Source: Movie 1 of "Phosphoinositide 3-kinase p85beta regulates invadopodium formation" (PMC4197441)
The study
The authors ask what p85β, a regulatory subunit of PI3-kinase, does in cell adhesion and invasion, using mouse fibroblasts and the human metastatic melanoma line BLM.

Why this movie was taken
It is the control for a comparison with p85β-depleted cells. BLM cells on a glass-bottomed dish were transfected with a negative control siRNA and, 24 h later, with GFP-paxillin, which marks cell-matrix adhesions; they were filmed after about 24 h more. Imaging is live TIRF microscopy (100x objective, depth 70 nm), so only signal next to the attachment plane is seen. Single greyscale panel; brighter means more GFP-paxillin. The methods state one image every 2 min; the file has 38 frames. No clock or scale bar is visible in the frames supplied.

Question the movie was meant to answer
How do paxillin-labelled adhesions behave over time in a control cell, in number, size, brightness, position and lifetime?

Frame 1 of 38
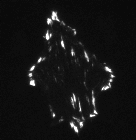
This melanoma cell is holding its substrate through integrin adhesions, sites where matrix-bound integrins connect through paxillin, talin and vinculin to actin. Small adhesions generally form beneath a protruding edge; some enlarge and elongate along stress fibres as myosin pulls on them, and others disassemble within minutes, so growth and loss together let a cell grip, crawl and let go. Paxillin is both a structural and a signalling part of this complex, and GFP-paxillin in TIRF reports how much of it sits at the attachment plane. The experiment asks how long adhesions last and where they turn over with p85β presumably intact, as the baseline for its depletion.

At the start the cell is well anchored at its corners. Paxillin is densest in thick clusters at both ends of the long axis and along two lateral lobes, while the edges between them carry few adhesions and probably span the gaps under tension. Further in, slender adhesions lie nearly parallel to the long axis, as expected if they are loaded by aligned stress fibres, though actin is unlabelled. Faint streaks under the cell centre may be young or dissolving adhesions. With several anchored corners, no single front is evident, and one frame cannot tell growing adhesions from shrinking ones.

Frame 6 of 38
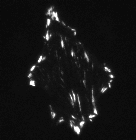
The cell is pushing out at one pole while the rest of its grip is mostly maintained and remodelled in place. Over about 10 min (at the stated 2-min interval), paxillin appears just beyond the existing cluster at that pole around frame 4 and builds up through frame 6, so new adhesions are forming where the membrane has advanced, probably driven by actin polymerisation. The old cluster stays behind them as an anchor. At the opposite pole the adhesions regroup into a thicker terminal patch, and a small new one appears beside the neighbouring corner.

Turnover is clearer inside. The parallel adhesions near this second pole thin slightly and shift a little toward the cell centre, and a faint streak among them almost vanishes. Such inward movement probably reflects paxillin gain at the inner end and loss at the outer, or sliding under myosin pull; these frames cannot separate the two. The lateral lobes largely persist, so these peripheral adhesions outlast the interval.

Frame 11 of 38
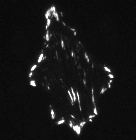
The cell is strengthening its grip at both poles while turning over weaker adhesions beneath its body. At the advancing pole, separate clusters fill in to form an almost continuous paxillin-rich rim, and a faint adhesion appears just outside its flank, consistent with slower, consolidating protrusion. Near the opposite pole, a dim contact beside the terminal patch, present since the first frame, elongates outward and roughly doubles its paxillin, much of it by frame 8, and the adhesion at the next corner along brightens too: weak existing contacts are maturing within minutes. The small new contact seen earlier at the other neighbouring corner also brightens a little and persists.

The parallel adhesions now brighten and extend toward the cell centre. Their inner ends advance further than their outer ends retreat, so paxillin addition at the inner end, probably under stress-fibre tension, must contribute; sliding alone would not lengthen them. Meanwhile, a small adhesion behind the terminal patch fades away, several slender adhesions in the other half of the cell weaken, and new faint streaks arise inside one lateral lobe. That lobe's edge adhesions persist but creep slightly inward.

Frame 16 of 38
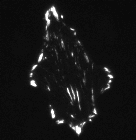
The cell has stopped gaining ground and is redistributing paxillin among the adhesions it already has. At the formerly advancing pole the tip holds its place while the clusters condense into thicker bars. The faint contact outside its flank becomes a compact bright spot by about frame 14 and persists, so it stabilised. Farther back, the adhesions of the opposite flank lose much of their paxillin, whereas those on the spot's own flank go both ways: the nearest and the farthest dim while two between them brighten.

The clearest loss is at the inner end of one lateral lobe, where a broad adhesion dims from about frame 13 and is only a faint remnant by frame 16. Its neighbour extends along the same edge, so the cell may be shifting load or paxillin to it, though the frames cannot show a transfer. Other adhesions stay bright, which argues for local disassembly rather than bleaching.

The parallel adhesions creep a little further inward but unequally: one brightens as the middle one thins. The slender adhesion beside them dims and separates from its corner anchor, so even aligned adhesions turn over individually.

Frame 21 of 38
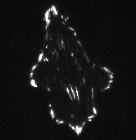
The cell is now losing paxillin from its adhesions faster than it adds it. The signal at the attachment plane falls by about a tenth, and strong anchors share in this: one bar of the first-pole tip shortens from its inner end and loses about a quarter of its paxillin, the terminal patch and the contact beside it dim, and a contact behind the tip on the flank fades by half. New contacts brighten meanwhile, so the loss is not uniform, as bleaching would make it.

The parallel adhesion nearest the slender flank adhesion loses its long outer tail, mostly between frames 17 and 19, while its inner end keeps advancing slowly. Paxillin loss at the outer end now outpaces gain at the inner end; sliding alone would not shorten it. Faint streaks beside the set return from about frame 19, along the line of an earlier streak that had died away, so paxillin may be gathering again along the same stress fibre. The small adhesion behind the terminal patch fades steadily.

From about frame 19, small adhesions appear just outside the previously stabilised spot, so protrusion has probably resumed on that flank rather than at the tip. Small contacts also strengthen just inside one lateral lobe. The opposite lobe's rim becomes more continuous and spreads along its shoulder toward the first pole, although its front does not move outward.

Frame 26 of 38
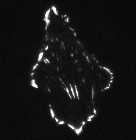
The cell is opening a new stretch of edge and building grip along it, while it dissolves contacts farther in. In the concave margin between one lateral lobe and the neighbouring flank, small paxillin spots appear from about frame 22 and form a short arc outside the old flank adhesion by frame 25. The dim outline of the cell moves out with them and the lobe's rim lengthens toward them, so the membrane has probably protruded there, with nascent adhesions gripping the substrate beneath. The old adhesion behind the arc brightens rather than dissolving, so grip is reinforced behind this edge as well as at it. Near the first pole, contacts outside the flank brighten as the previously stabilised spot behind them fades, so even a contact that persisted for many minutes is replaced as the edge moves on.

The faint streaks beside the parallel adhesions strengthen into a thin line by frame 26, supporting the idea of contacts growing along a neighbouring stress fibre. Meanwhile, the small adhesion behind the terminal patch is gone by about frame 24, the nearby corner anchor shrinks, and slender adhesions in the first-pole half weaken. The terminal patch narrows into smoother arms but persists, and the contact beside it regains the paxillin it had lost, so the main anchors outlast this turnover.

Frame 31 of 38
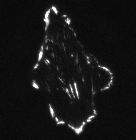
The cell is loosening its hold along one lateral lobe while consolidating contacts elsewhere. In the lobe on the side of the slanting line beside the parallel set, the small adhesion between the two main anchors dissolves by about frame 29. The anchor nearer the second pole shrinks and creeps inward, and the adhesion on the other side of the gap shortens and begins to split, so the margin between them is probably drawn taut or retracting under tension. The next anchor along extends toward the first pole as a small adhesion behind it shrinks.

The parallel adhesions diverge: the one farthest from this lobe brightens and grows inward, while its two neighbours thin and the slanting line breaks away and shortens. Turnover is therefore set locally, probably by each adhesion's own actin bundle. The slender flank adhesion dims by about frame 28, then a thinner streak extends farther inward, and a short contact branches from its foot toward the opposite lobe.

Near the first pole, the outer flank contacts merge into a brighter cluster as that edge moves out, so protrusion there is maturing into firm grip. In the concave margin, the arc holds but stays faint while the older adhesion behind it brightens and the lobe's rim lengthens further toward it, so the new edge has not yet replaced its older grip.

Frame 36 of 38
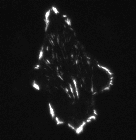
The cell is thinning its newest side contacts while its polar anchors hold and are reshaped. In the concave margin beside the lobe with the continuous rim, the small arc loses over half its paxillin by frame 36, and the older adhesion behind it weakens but remains as two spots. The lobe's rim meanwhile keeps lengthening along this margin, and the cell's dim outline retreats only partly. The nascent spots therefore did not mature themselves, but much of the ground they opened is still covered, perhaps now held from the rim. On the opposite flank, faint contacts near the first pole also dissolve, and the lobe anchor ahead of them shortens. The adhesion at the edge of that lobe's gap has split into two short bars, as its margin goes on creeping inward.

At the second pole, one arm of the terminal patch thickens as the other thins and nearly separates, and the fragments at the neighbouring corner join into a curved bar: paxillin is being redistributed within persistent anchors.

The outermost parallel adhesion keeps extending inward while its outer end barely moves, again requiring inner-end addition, whereas its two neighbours weaken. Short streaks arise under the first-pole half by about frame 34, so new central contacts still form amid the losses.

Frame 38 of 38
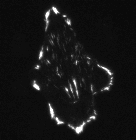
The cell ends the movie still held by its edge anchors, with turnover concentrated in the slender adhesions beneath it. Over about 4 min, the flank adhesion loses the thin inward streak it had grown earlier, leaving a short bar, so that extension was transient. The slanting line shortens from its outer end. In the parallel set, the longest adhesion keeps its inner end in place but dims, mostly in its outer half, the middle one thins, and the fragments of the third join into one streak with a brighter inner end. A faint spot that has lingered just outside the set sharpens by frame 38, perhaps a new contact maturing. At the neighbouring corner, the small upper adhesion dims and the curved bar thins, while the terminal patch stays bright and fills out.

Across roughly 74 min, then, major anchor sites persist while many smaller adhesions form or dissolve within minutes. A lasting site need not keep all its molecules: in other cells, photobleaching shows part of the paxillin exchanging while about 40% stays bound for over half an hour (PMC6639384). The cell has remodelled its grip with little net travel, possibly because its several anchors oppose one another.

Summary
This melanoma cell grips its substrate through integrin adhesions containing paxillin, and it continually adds to, shifts or dissolves them, probably under actomyosin tension. In the first 20 min (2-min interval assumed) one pole advances by about 4% of the cell's length, new adhesions form beyond its old cluster, and they consolidate into a rim. Paxillin at the attachment plane rises about 17% in this time. The tip then stalls, and the signal falls back by about a fifth by 42 min as flank adhesions weaken, an inner lobe contact dissolves, and tip and second-pole anchors dim; it later partly recovers. From about 36 to 50 min the cell starts new contacts on the first pole's flank and in a concave margin. The flank contacts merge into a lasting cluster as that edge moves out. The concave-margin arc fades by about 66–70 min, although the neighbouring lobe's rim extends along that margin and much of the new ground stays covered. The other lobe creeps inward throughout and loses its middle contact by about 56 min. The second pole stays anchored. Beneath the body, a parallel set shifts inward. The cell ends at 74 min with a reorganised grip and little net travel.

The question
The movie answers this partly. Position is clearest: large adhesions stay at poles and lobes, while slender ones lie inside and the parallel set creeps inward (frames 1, 11, 21, 31, 38). Lifetimes vary: polar and main lobe anchor sites last all 74 min; a small corner contact new at about frame 4 persists and joins its corner anchor; the concave-margin arc lasts about 25 min (frames 22–36); and a flank streak lasts about 15 min (frames 30–38). Brightness and size change independently, even between neighbours. Number stays steady: about 33 distinguishable adhesions at the start, about 40 near frame 21 and about 33 at the end, with the faintest uncertain. One cell cannot show p85β's role. The paper's other movie shows a cell with smaller, more scattered contacts, but that is one cell against one, and the control identity here rests on file order.

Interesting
1. The parallel adhesions shift inward as a set: by frame 38 both ends lie closer to the cell centre than in frame 1. In the longest, the inner end advances almost steadily, by about 15% of the cell's length, while the outer end moves mostly in one step around frames 17–19. That favours separate gain and loss at the two ends over sliding as a unit, though sliding may contribute, and they could be becoming fibrillar adhesions. The shift is clear; its mechanism is not settled. Photobleached marks on single adhesions, tensin labelling and mild myosin inhibition would test it.

2. Separate peripheral clusters become slim bars or arcs running along the edge, most clearly at one lobe and the second pole (frames 1, 31, 38). Edge-parallel actin cables may be pulling on them as protrusion slows. I am fairly sure of the pattern but not the cause. Co-imaging actin and a membrane marker, then cutting a cable by laser, would test it.

3. Faint streaks become more numerous beneath the first-pole half from about frame 34 (14–19 per frame, against 6–16 before), as nearby flank contacts weaken. The cell may be shifting grip from edge to interior, or its membrane may be settling closer to the glass. Confidence is moderate to low; a membrane reference in TIRF plus active-integrin staining would help.

